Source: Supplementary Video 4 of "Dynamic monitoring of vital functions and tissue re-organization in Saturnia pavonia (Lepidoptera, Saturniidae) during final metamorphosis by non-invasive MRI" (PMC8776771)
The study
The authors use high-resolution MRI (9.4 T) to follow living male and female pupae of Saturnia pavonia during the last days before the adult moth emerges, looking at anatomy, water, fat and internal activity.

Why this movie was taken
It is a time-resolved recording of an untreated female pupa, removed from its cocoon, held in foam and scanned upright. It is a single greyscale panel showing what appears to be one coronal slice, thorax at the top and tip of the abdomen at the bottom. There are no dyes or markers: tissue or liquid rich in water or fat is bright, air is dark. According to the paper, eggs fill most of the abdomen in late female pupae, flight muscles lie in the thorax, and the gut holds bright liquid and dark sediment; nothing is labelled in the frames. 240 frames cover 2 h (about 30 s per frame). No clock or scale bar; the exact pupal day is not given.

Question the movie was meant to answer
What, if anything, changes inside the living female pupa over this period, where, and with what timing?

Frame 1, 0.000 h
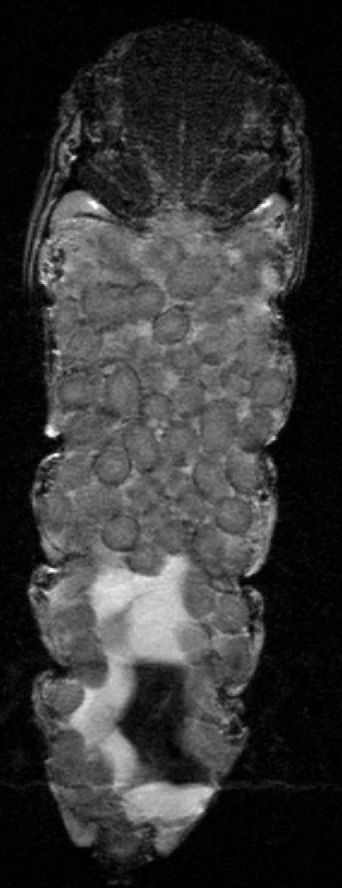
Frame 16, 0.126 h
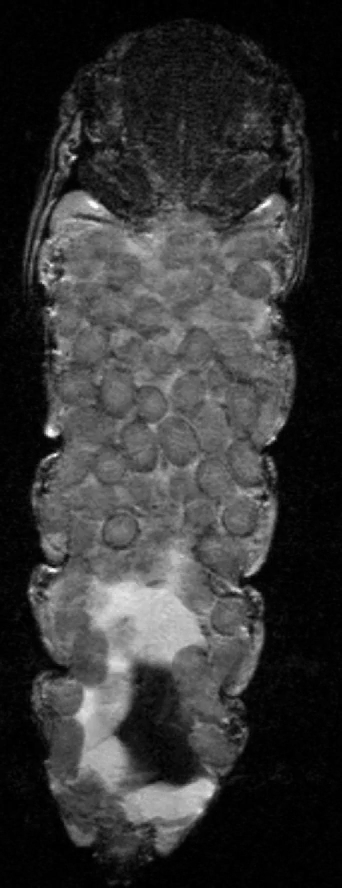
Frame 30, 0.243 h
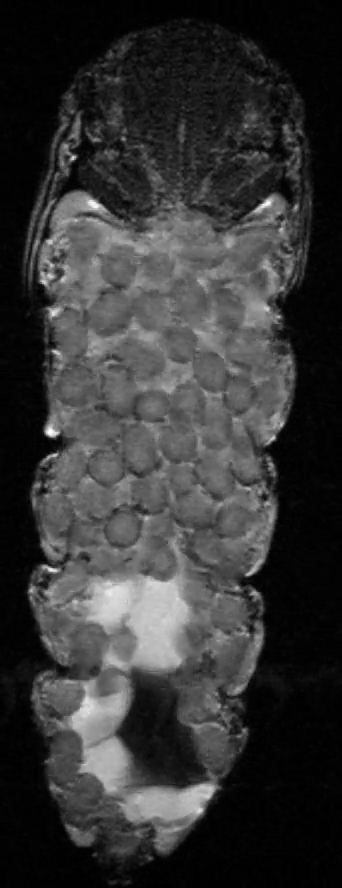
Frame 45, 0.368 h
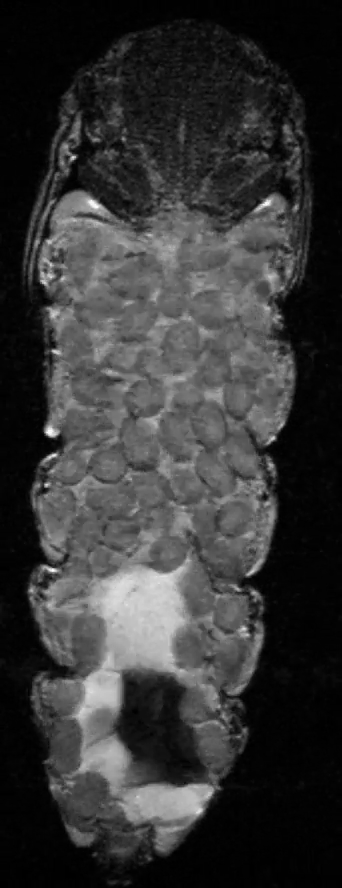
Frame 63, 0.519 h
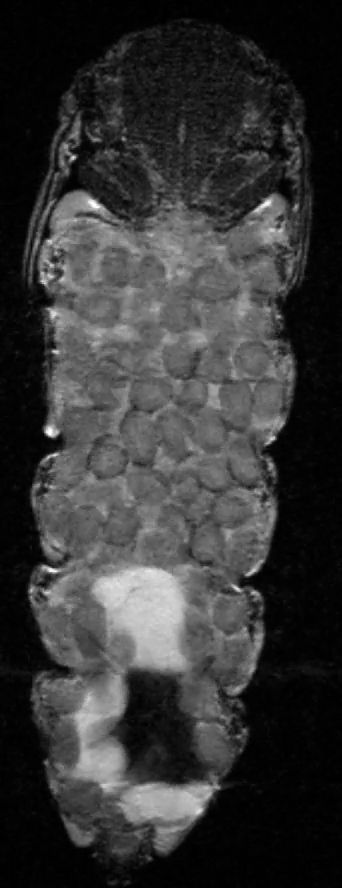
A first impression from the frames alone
Irregular bouts of internal abdominal rearrangement inside an unmoving pupal case. Seen: eggs and hindgut outline are rearranged within one or two frames, then rest for minutes, in about twelve bouts with onsets about 4 to 16 min apart. Segment outlines and flight muscles hold. Established: an insect can move haemolymph and ventilate with abdominal muscle, and males in this study compress air sacs every few minutes. Inference: the egg-filled female makes a comparable motor act, but no collapsing air space is visible here. A rigid case with nearly incompressible contents needs compliance somewhere, perhaps small air sacs or tracheae outside the slice. The egg movement could then be a readout of breathing or of haemolymph transport.

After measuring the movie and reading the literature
Moth eggs reshuffle in bouts before adult emergence
Inside one motionless female moth pupa the packed eggs are reshuffled in about 15 short bouts over two hours, roughly every 8 minutes, and unlike the air-sac strokes in one filmed male, which spring back, the eggs mostly stay in their new places.

What causes the movement is untested: no file measures muscle, gas or air volume, there is no second female, and the one air test possible in this slice was negative.

What is seen, in one female, is clear. Her abdomen is packed with eggs and her case is still. Egg-field change between frames rises two- to threefold in short episodes that the thorax does not share. Ten to 16 runs are counted, depending on threshold. A working list of 15 begins every 3.5 to 15 minutes, mean 8, more evenly than a random process with dead time (P = 0.002 for that list), so 'loosely regular' is better than 'irregular'. Waist, eggs and hindgut liquid change within one 30-second frame. The case moves under about 0.3 pixel. Eggs near the waist also creep between bouts, so rest is incomplete.

Do the eggs come back? I compared the texture before and after each bout with equal spans of rest. Lower eggs changed more than the median rest span in 14 of 14 testable bouts, and more than every rest span in 10 of 14. For upper eggs the counts are 13 and 7 of 14; for the thorax, none of 14 exceeded every rest span. One bout, at frame 207, left the upper eggs no more changed than rest and coincides with a global noise blip. In the male movie 6 of 6 strokes return to 0.95-0.98 of the earlier image. Eggs may also leave the 0.75 mm slice, and partial recoil is possible.

The reader suggested a motor act like the male's, perhaps breathing. Shared onset and a roughly similar rate (about 7.5 against 6 per hour) favour this. But the signs that mark ventilation in the male are absent: no air space shrinks in the slice, no thoracic tracheae open, and there is no full return. The rate is also below the paper's 10-20 per hour. Ovariole or oviduct contraction, which in isolated fly ovaries comes in much faster bouts, and gut contraction remain open. The paper's late females show no obvious abdominal air sacs, so where the compliance lies is unknown.

The source paper already reports 'pronounced egg movement within the ovaries'. Manduca MRI shows air-sac compressions that return to rest. What is left as new is the bout timing and the non-return, in one female against one male. Movie 5 repeats the same recording.

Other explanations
(a) Ovariole or oviduct contraction (about 0.28). For: the paper says 'within the ovaries'; fly ovaries contract spontaneously in bouts; non-return fits. Against: fly bouts 1.1/min in isolated tracts, far faster; hindgut liquid moves too, zero lag; no consistent net egg transport (cumulative in-plane +5.9 px upper, -9.7 px lower).
(b) Gut contraction pushing eggs passively (about 0.17). For: the paper attributes male strokes to muscle round the gut; hindgut outline changes. Against: hind region keeps its texture better (0.80 across bouts), though that region has larger, smoother structures, so this is weak.
(c) Pre-emergence motor activity of the pharate adult (about 0.08). For: late-looking stage. Against: thorax still; day not given.
(d) Scanner, codec or drift artefact (about 0.02). Against: thorax shows 0 of 14 changes and new arrangements persist. Bouts 190 and 207 are weaker because of global blips.
(e) For non-return: eggs crossing the 0.75 mm slice, plus creep between bouts. Creep is controlled by equal-lag rest pairs; through-plane travel is not, but full elastic recoil would restore the same slice. Partial recoil is not excluded.

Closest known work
Nearest: PMC8776771 (source, opened), which already reports egg movement and male strokes with a still surface. Left as new: bout count and spacing, and the non-return in the female (10 of 14 below every rest pair) against recovery in the male (6 of 6).
PMC3061581 (Manduca pupa MRI, opened by passages): air-sac compressions returning to a static position within seconds, abdominal movements, gut peristalsis; no eggs in the passages read.
PMC1526757 (Drosophila ovary, opened by passages): spontaneous bouts of ovary contraction, 1.1/min, isolated; also states that lepidopteran ovaries lack peritoneal sheaths.
PMC4900654 and PMC5319339 (opened by passages): Manduca gut MRI and blow fly X-ray; no egg motion in the passages read.
PMC3011924, PMC10971136: abstract openings only. Search covered open PMC titles and abstracts only, so older moth-ovary and pupal-pressure work may be missed.

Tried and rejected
In-plane air change in the female: none, while a dark count finds the five large male strokes. Tracheal opening in the female thorax: none. Travelling wave: none resolved at 30 s. Net egg transport: no consistent sign; flow recovered a known 4 px shift, but long-bout sums are rough. Scanner clock: weak autocorrelation. Independent repeat in Movie 5: same recording. Male stroke counts from Movie 5: detector missed known strokes, not used.

